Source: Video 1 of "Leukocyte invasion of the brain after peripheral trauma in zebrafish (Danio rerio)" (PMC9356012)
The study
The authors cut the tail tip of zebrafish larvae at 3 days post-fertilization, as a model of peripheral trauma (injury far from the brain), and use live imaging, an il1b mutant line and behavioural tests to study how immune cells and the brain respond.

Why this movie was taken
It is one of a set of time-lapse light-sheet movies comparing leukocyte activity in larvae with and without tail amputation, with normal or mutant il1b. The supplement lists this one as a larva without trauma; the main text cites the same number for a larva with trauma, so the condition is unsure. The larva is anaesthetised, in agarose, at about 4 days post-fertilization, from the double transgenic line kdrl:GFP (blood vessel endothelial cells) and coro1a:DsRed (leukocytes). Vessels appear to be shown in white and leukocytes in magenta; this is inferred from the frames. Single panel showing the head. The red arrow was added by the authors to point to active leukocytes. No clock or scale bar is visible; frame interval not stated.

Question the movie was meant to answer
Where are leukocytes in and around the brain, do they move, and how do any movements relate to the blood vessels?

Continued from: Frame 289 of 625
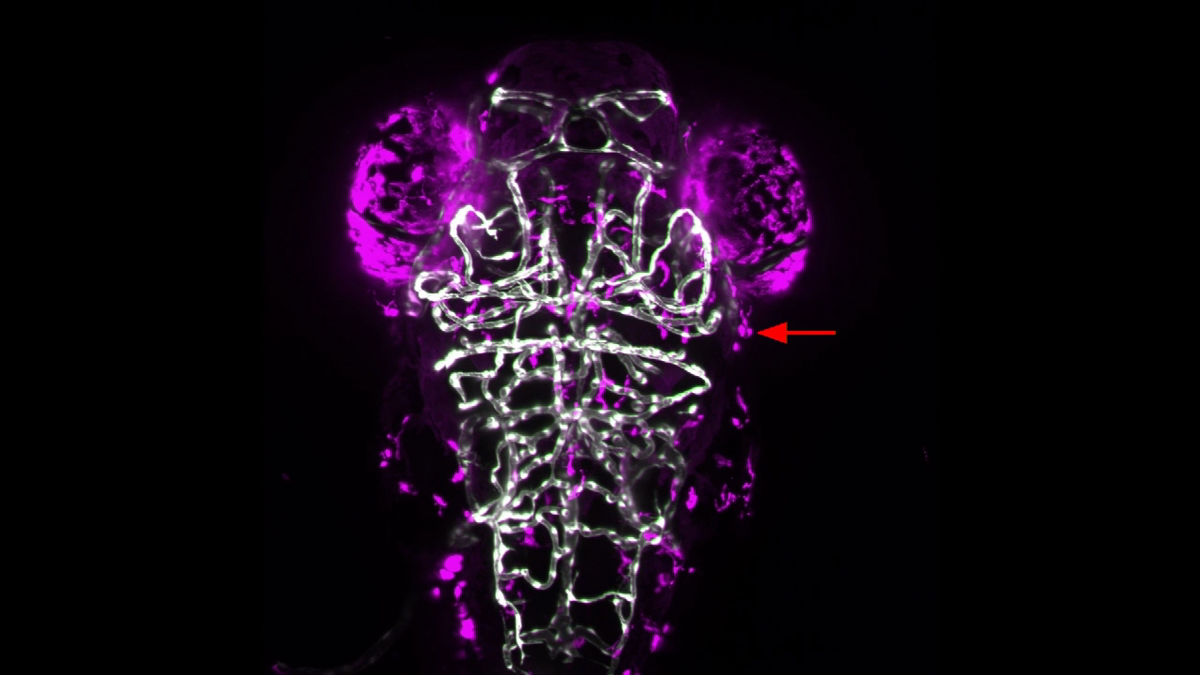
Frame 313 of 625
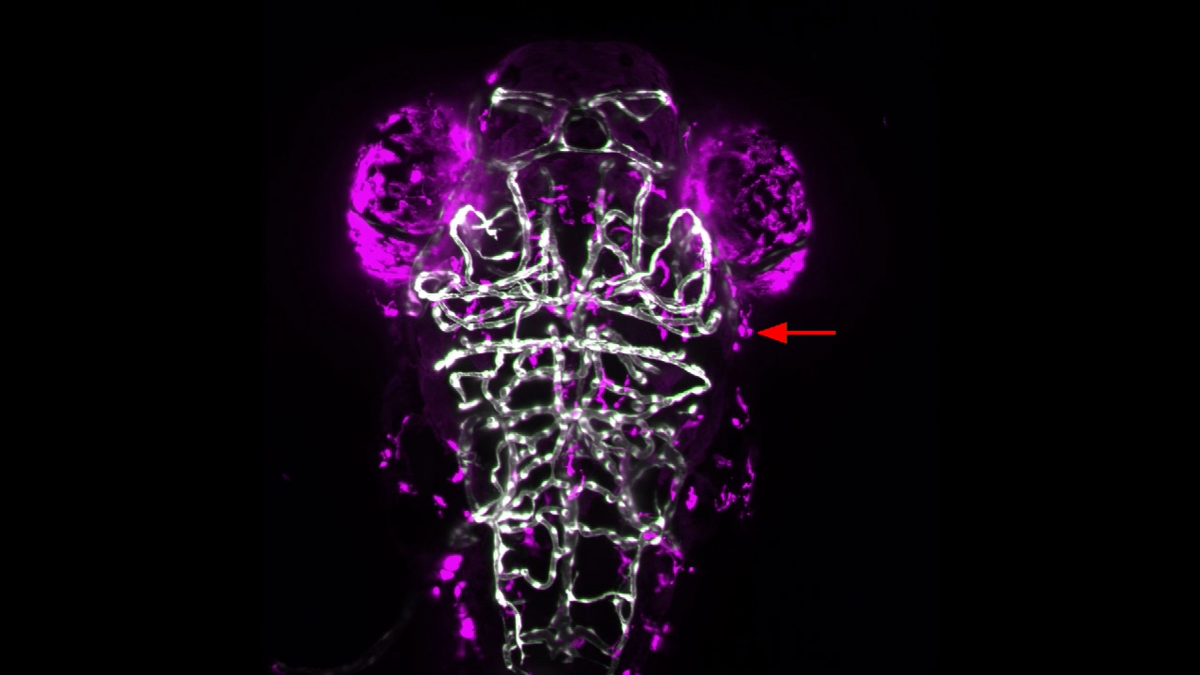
The leukocyte in the medial midbrain vessel advances again after its pause. Its signal leaves the segment just ahead of the fork and reappears about two vessel widths further forward in the same vessel, again filling the lumen. One disappears as the other appears, so this is probably the same cell, moving between stops along the inner wall or nudged on by flow. It stays in line with the vessel and does not spread into the tissue, so nothing indicates that it is leaving the blood.

Elsewhere the population is quiet, with no division or entry into brain tissue. The midbrain cell that had become a crescent beside the looping vessel keeps that shape, though more of its signal now lies at the forward end. It may be holding against something unlabelled, but neither contact nor uptake can be seen.

Outside the brain, the leukocyte near the anterior forebrain vessel stays where it appeared, and the spread cell behind the eye opposite the arrow and the arrowed group hold position. Individual cells thus move or reshape in separate episodes between pauses, with no sign of a coordinated response across the head.

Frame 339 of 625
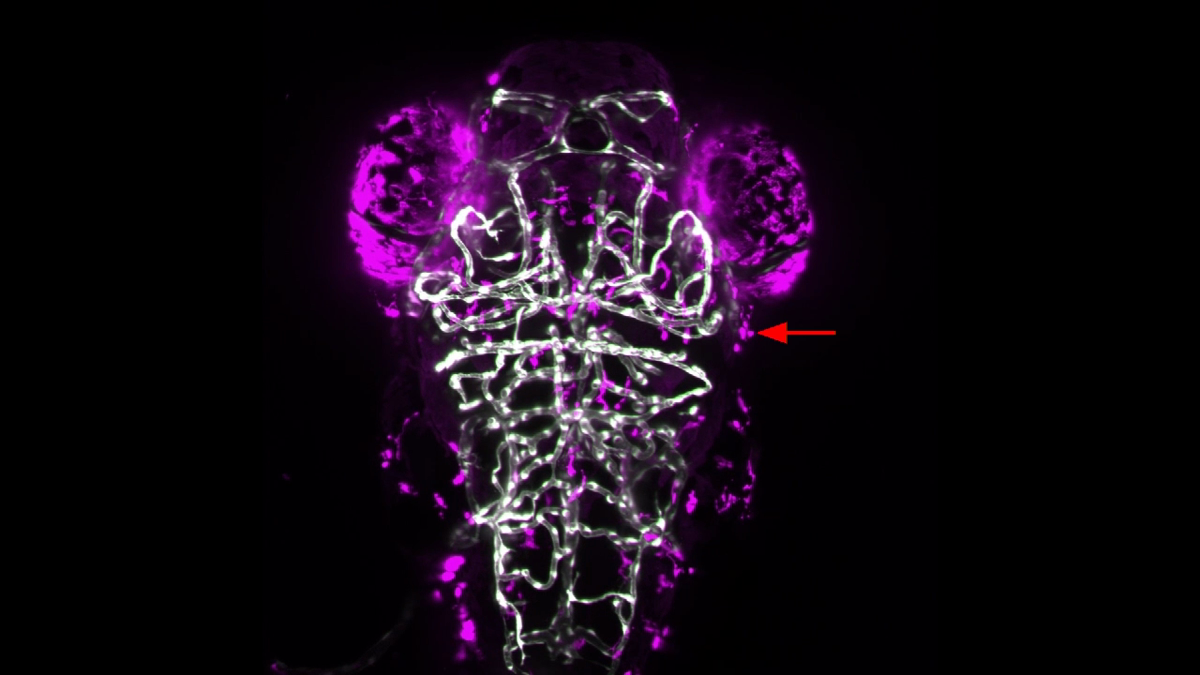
The leukocyte in the medial midbrain vessel rounds up at its forward position, stays for most of the interval, then is gone at the end. It has probably detached into the blood or moved into a part of the vessel too deep to show; no signal appears in the tissue beside it, so there is no evidence that it crossed the wall. In the last image a weaker coro1a signal shows at the fork behind, which could be another cell passing through.

Outside the brain, the arrowed cells behind the eye rearrange: two closely set rounded bodies become a more irregular, lobed group at the same site, and the thin processes ahead of them look more beaded. They are probably extending and retracting actin-driven protrusions, although cells shifting in depth could look similar. Beside the ear opposite the arrow, a thin, beaded leukocyte process or chain gains a second bead at its front and so reaches further along the ear's edge. The leukocyte near the anterior forebrain vessel grows larger and rounder in place. In the midbrain, the crescent-shaped cell, probably a microglial cell or macrophage, keeps its curved form beside the looping vessel.

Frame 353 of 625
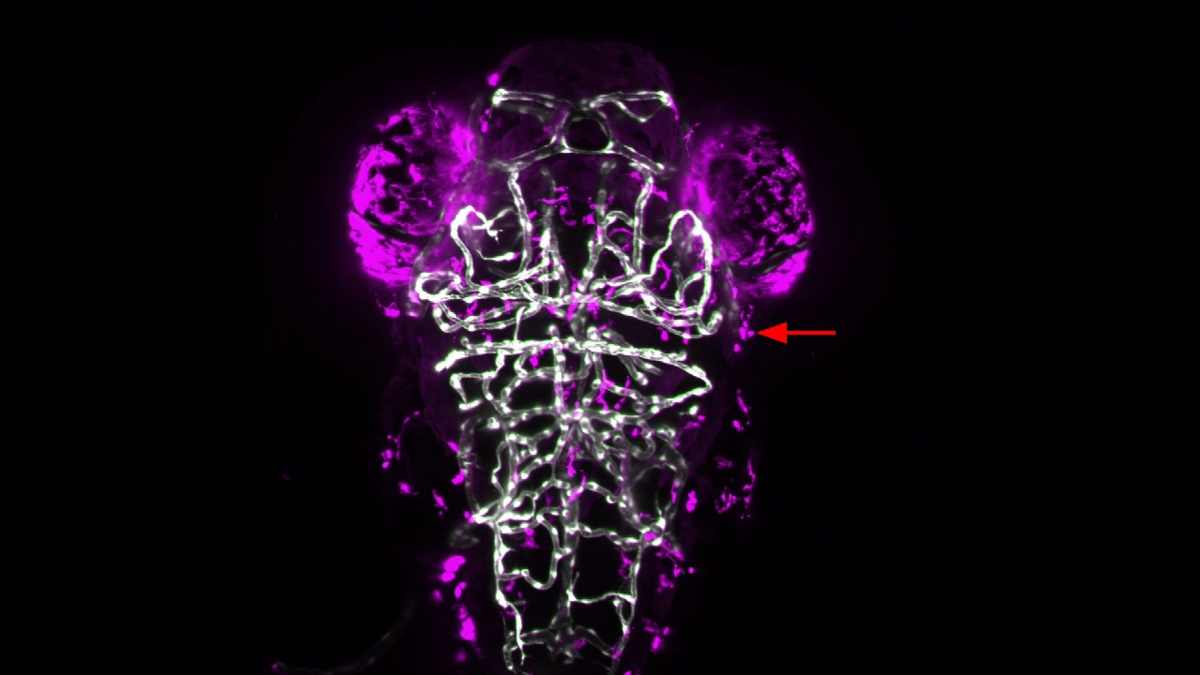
The leukocytes stay resident over this short interval, with at most one small change in shape. The midbrain cell beside the looping vessel, probably a microglial cell or macrophage, loses some of its smooth crescent curve and looks more kinked by the end, while its body stays at the same site. If real, this is probably a local actin-driven adjustment, and it would mean that the crescent I called long-lasting is still being modified. A slight tilt of the cell in depth could look the same.

The branched hindbrain cells keep their bodies and main processes, and the arrowed group holds the lobed arrangement it had just adopted, so that rearrangement did not lead to dispersal. The leukocyte near the anterior forebrain vessel remains paused. The medial midbrain vessel stays clear of the leukocyte that had occupied it, which therefore has not returned. A brief flash in a lateral midbrain vessel on the arrow side brightens both reporters together, so it need not be a leukocyte. The endothelial network is unchanged, with no visible entry into the brain.

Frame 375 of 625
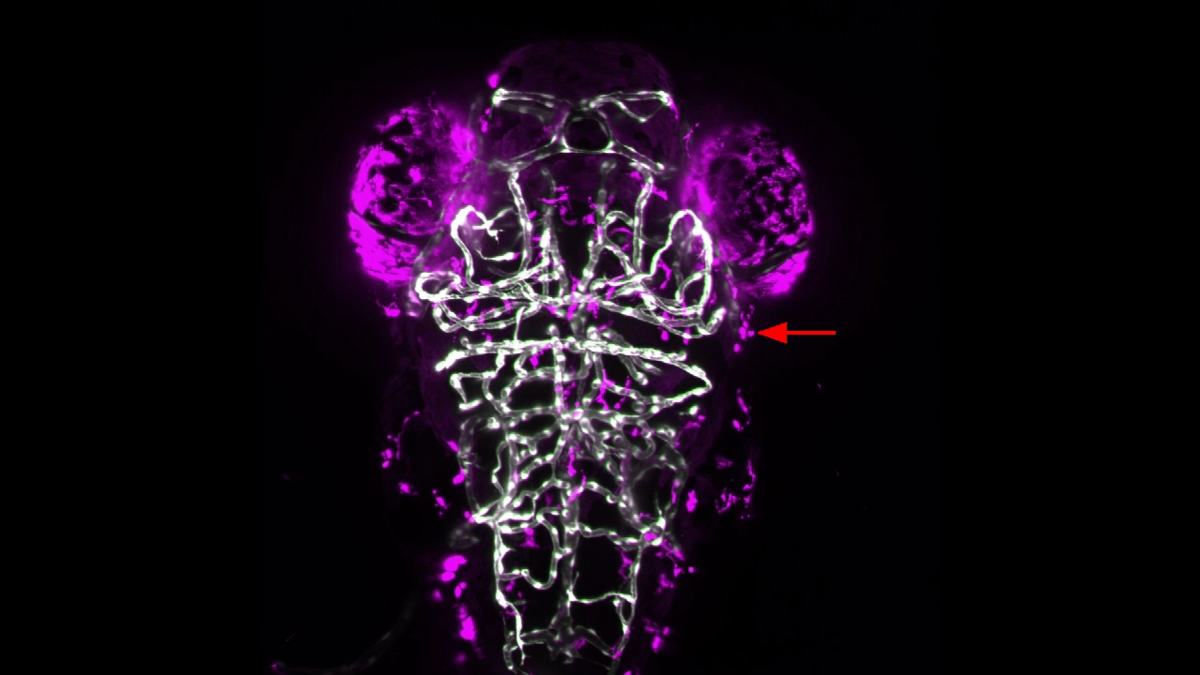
The leukocytes barely change over this short interval, which holds little elapsed time. In the midbrain, the cell beside the looping vessel, probably a microglial cell or macrophage, keeps its kinked outline, with only a slightly narrower link to its rear part, so its recent change was not a brief fluctuation, and it still has not moved off. At the front of the midbrain, near the midline between the two long vessels, a branched cell keeps the hooked process it has carried for some time; the process curves within the gap between the vessels rather than running along either one, which fits tissue sampling.

Outside the brain, the leukocyte near the anterior forebrain vessel becomes slightly larger and sits closer to the vessel tip, probably by spreading or rising from a deeper level. The beaded process along the ear opposite the arrow keeps the reach it had gained. The arrowed group and the endothelial network are essentially unchanged, with no visible entry into the brain. A brief flash in a lateral vessel on the arrow side brightens both reporters, so it is not evidence of a leukocyte.

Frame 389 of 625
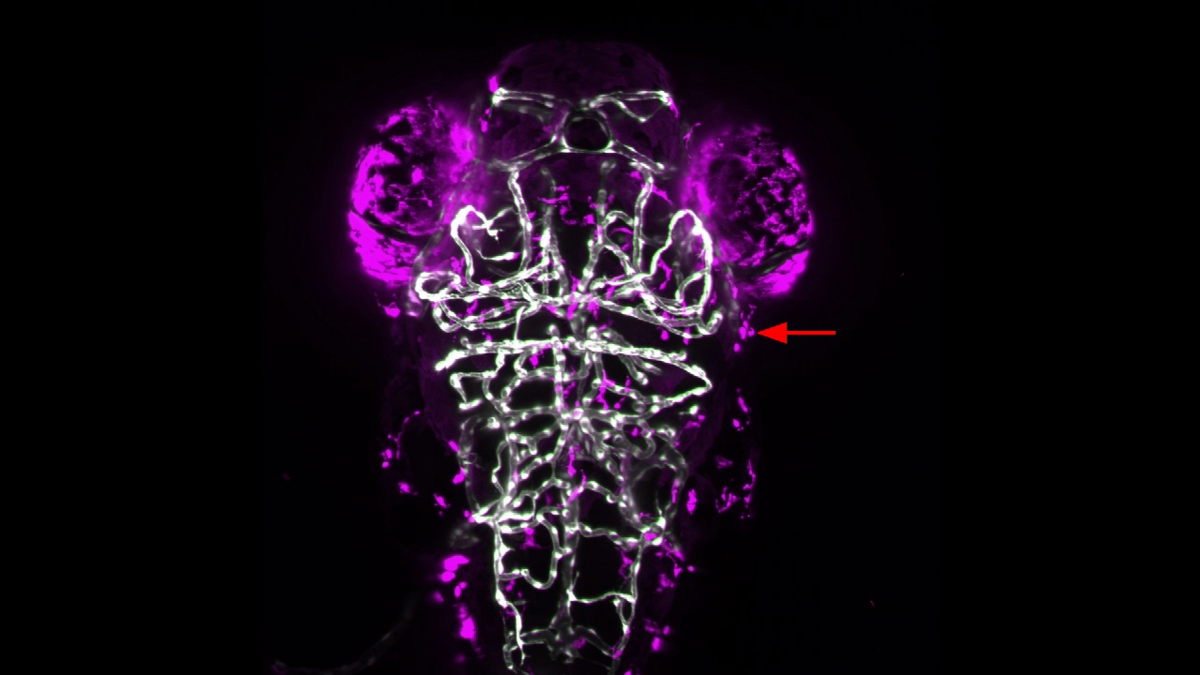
The leukocytes stay resident, and the clearest change is a small one outside the brain. The cell beside the lateral end of the anterior forebrain vessel, which had rounded up earlier, becomes longer and more angular, with its signal reaching back toward the vessel tip. If this is real reshaping, the cell is probably extending an actin-driven protrusion while its body stays put, so its pause is not complete inactivity. A slight turn in depth could look similar, and the closeness to the endothelium does not show contact or passage through the vessel wall.

The branched hindbrain cells, probably microglia or macrophages, keep their bodies and main processes, and the cell in the posterior vessel loop remains behind the transverse vessel. The arrowed group also holds its arrangement. In one image only, brighter patches line several points of the midline vessel of the posterior hindbrain; they suit cells carried in the blood, but both reporters brighten, so their identity is uncertain. With no cell seen to progress along a vessel, this interval fits local surveillance rather than recruitment into the brain.

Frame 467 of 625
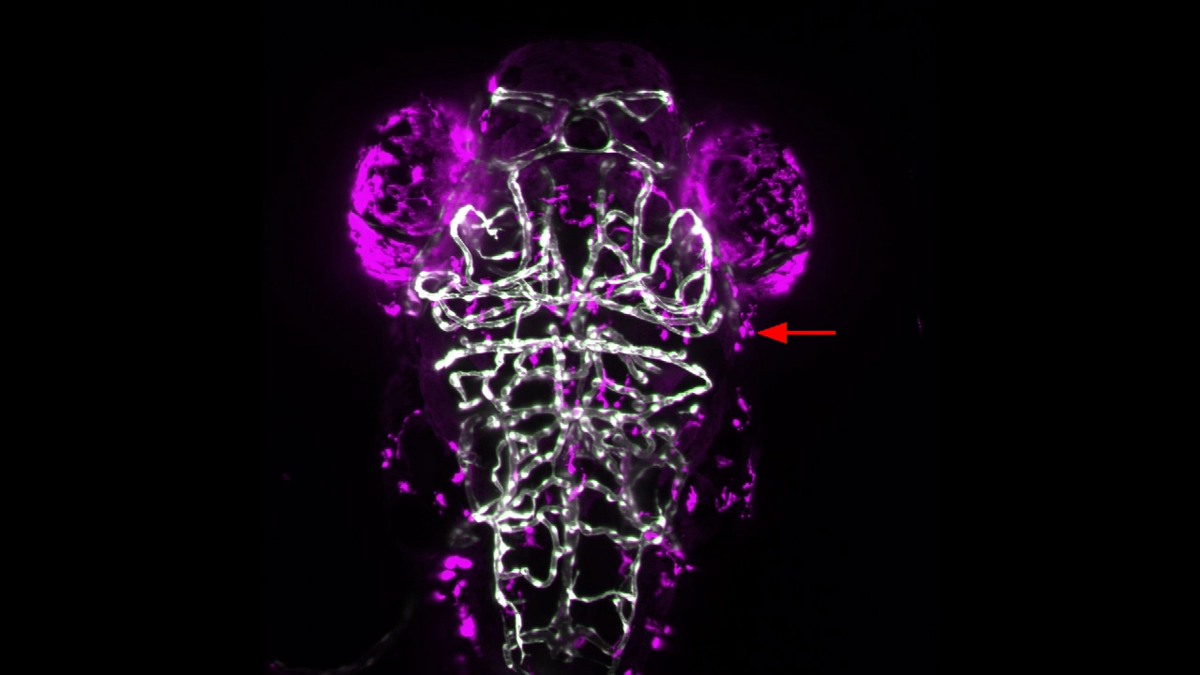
A brain leukocyte extends its hooked process until it meets another cell, while the population as a whole stays resident. At the front of the midbrain, the process near the midline had pointed across the dark gap between the two long vessels. A triangular leukocyte on the far side sends a lobe back toward it, the gap between them closes, and the two signals stay joined. Both are probably microglia or macrophages, so this could be mutual contact, but overlap at different depths would look the same.

In the hindbrain, the branched cells beside the midline vessels hold their bodies and main branches, and the cell in the posterior vessel loop stays behind the transverse vessel and becomes slightly narrower. Outside the brain, the joined cells beside the posterior hindbrain, opposite the arrow, become more rounded and lobed without dispersing. The leukocyte between the forebrain and the eye on that side, present throughout, keeps a forward process toward the vessel tip.

The arrowed group shows only marginal reshaping, mostly in its thin forward processes. The endothelial network is unchanged, and no leukocyte visibly follows a vessel or enters the brain.

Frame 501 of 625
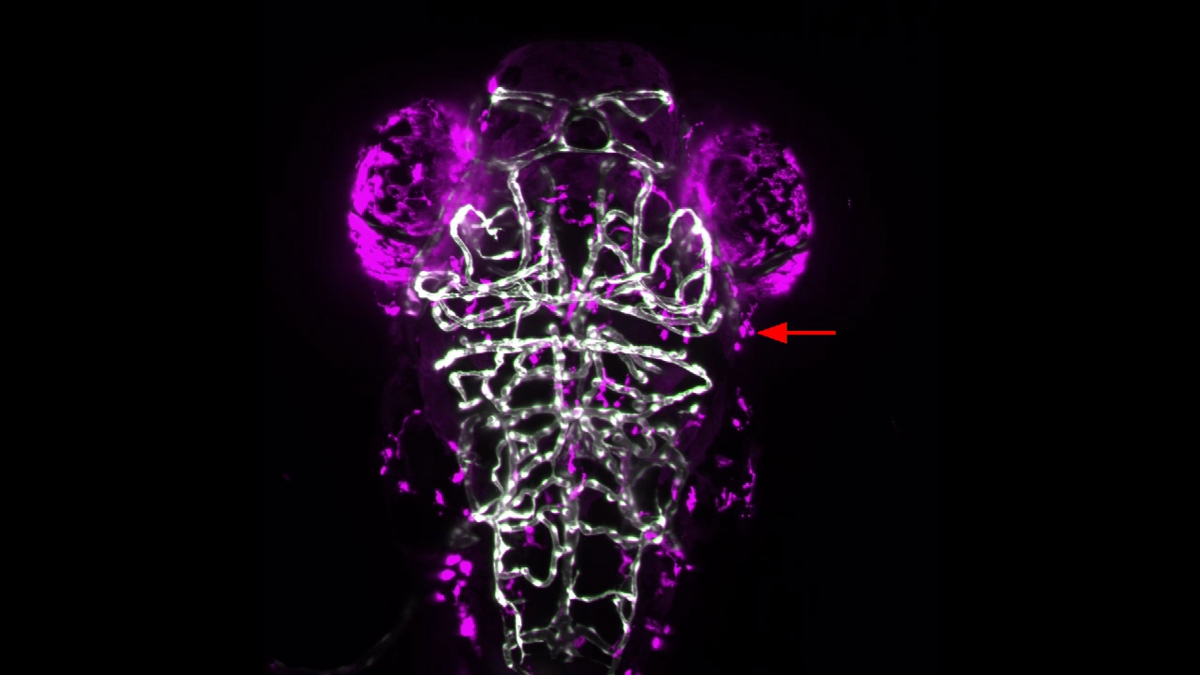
The leukocytes beside the posterior hindbrain, on the side opposite the arrow, round up and pull apart, while the wider population stays resident. The broad, joined signal there breaks up early in the interval into separate rounded bodies, which keep their gaps to the end. Loss of spread protrusions and cortical contraction probably explain this, although cells shifting in depth could also expose gaps. The separation argues against my earlier possibility of fusion and favours temporary contact or overlap. One more body is distinguishable than before, but a hidden neighbour coming into view is as likely as division, and no dividing cell can be identified.

A second separation occurs at the outer side of the ear, on the same side of the head. A rounded leukocyte leaves its neighbour and moves backward by more than its own width, so it is probably crawling and not merely reshaping.

In the brain, the branched hindbrain cells, probably microglia or macrophages, and the vessel-loop cell keep their sites, as does the arrowed group. The endothelial network is unchanged, with no visible vessel-guided crawling or entry into the brain.

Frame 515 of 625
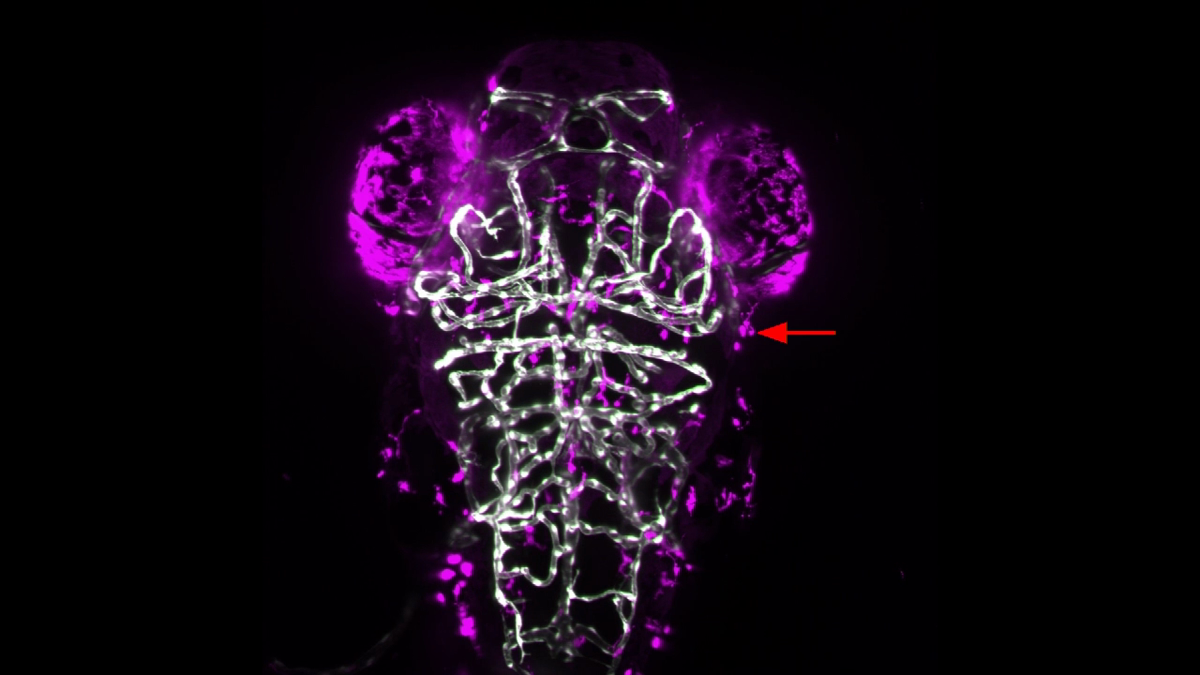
The leukocytes stay resident over this short interval, and only the cells beside the posterior hindbrain, opposite the arrow, show a likely change. The cells that had just rounded up and separated keep their gaps, so the loss of contact has outlasted the separation itself, but they still have not dispersed. The larger leukocyte at the rear of this cluster becomes slightly more lobed in outline. Local actin-driven protrusion probably explains this, although overlapping cells shifting in depth could look the same. At the outer side of the ear, the leukocyte that had left its neighbour creeps only slightly further back, so it is slowing.

In the brain, the branched midbrain and hindbrain cells, probably microglia or macrophages, keep their bodies and main processes, and the arrowed group behind the eye holds its arrangement. The endothelial network is unchanged, with no leukocyte visibly following a vessel or entering the brain. Rounding in the posterior cluster therefore has not been followed by migration so far.

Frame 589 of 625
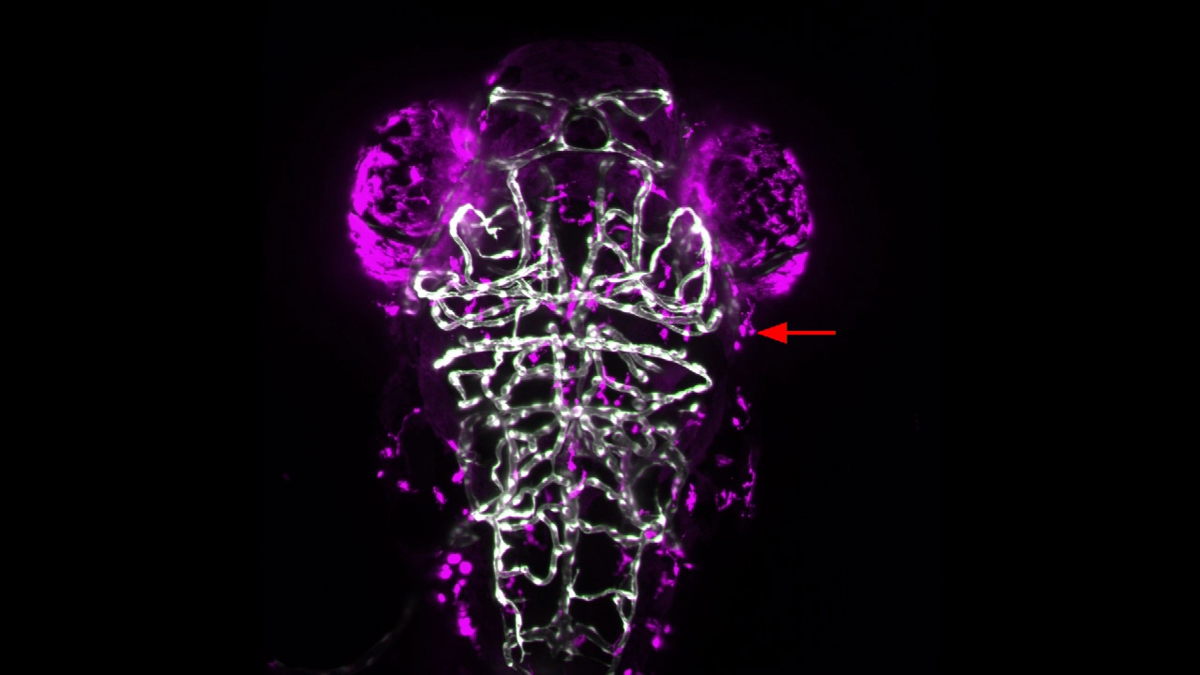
The leukocytes stay resident, and the clearest remodelling is outside the brain, where the posterior hindbrain cluster opposite the arrow rounds up further. Its forward cells become smoother and more spherical over most of the interval while keeping their sites, probably by withdrawing protrusions under cortical tension; one looks lobed again by the end. Why they do so is unclear: rounding can accompany weaker adhesion, preparation for division or cell stress, and no division or departure is seen.

The leukocyte beside the anterior forebrain vessel becomes smaller and leaves a gap at the vessel tip by the end. It has probably retracted its rearward extension, although sinking deeper could look similar; either way, its closeness to the endothelium was temporary. The cell that had moved back at the outer side of the ear has stopped.

In the posterior vessel loop, the brain leukocyte holds its body and keeps a thin rearward foot. The arrowed group and branched hindbrain cells barely change. The endothelial network is stable, with no visible crawling along vessels or entry into the brain.

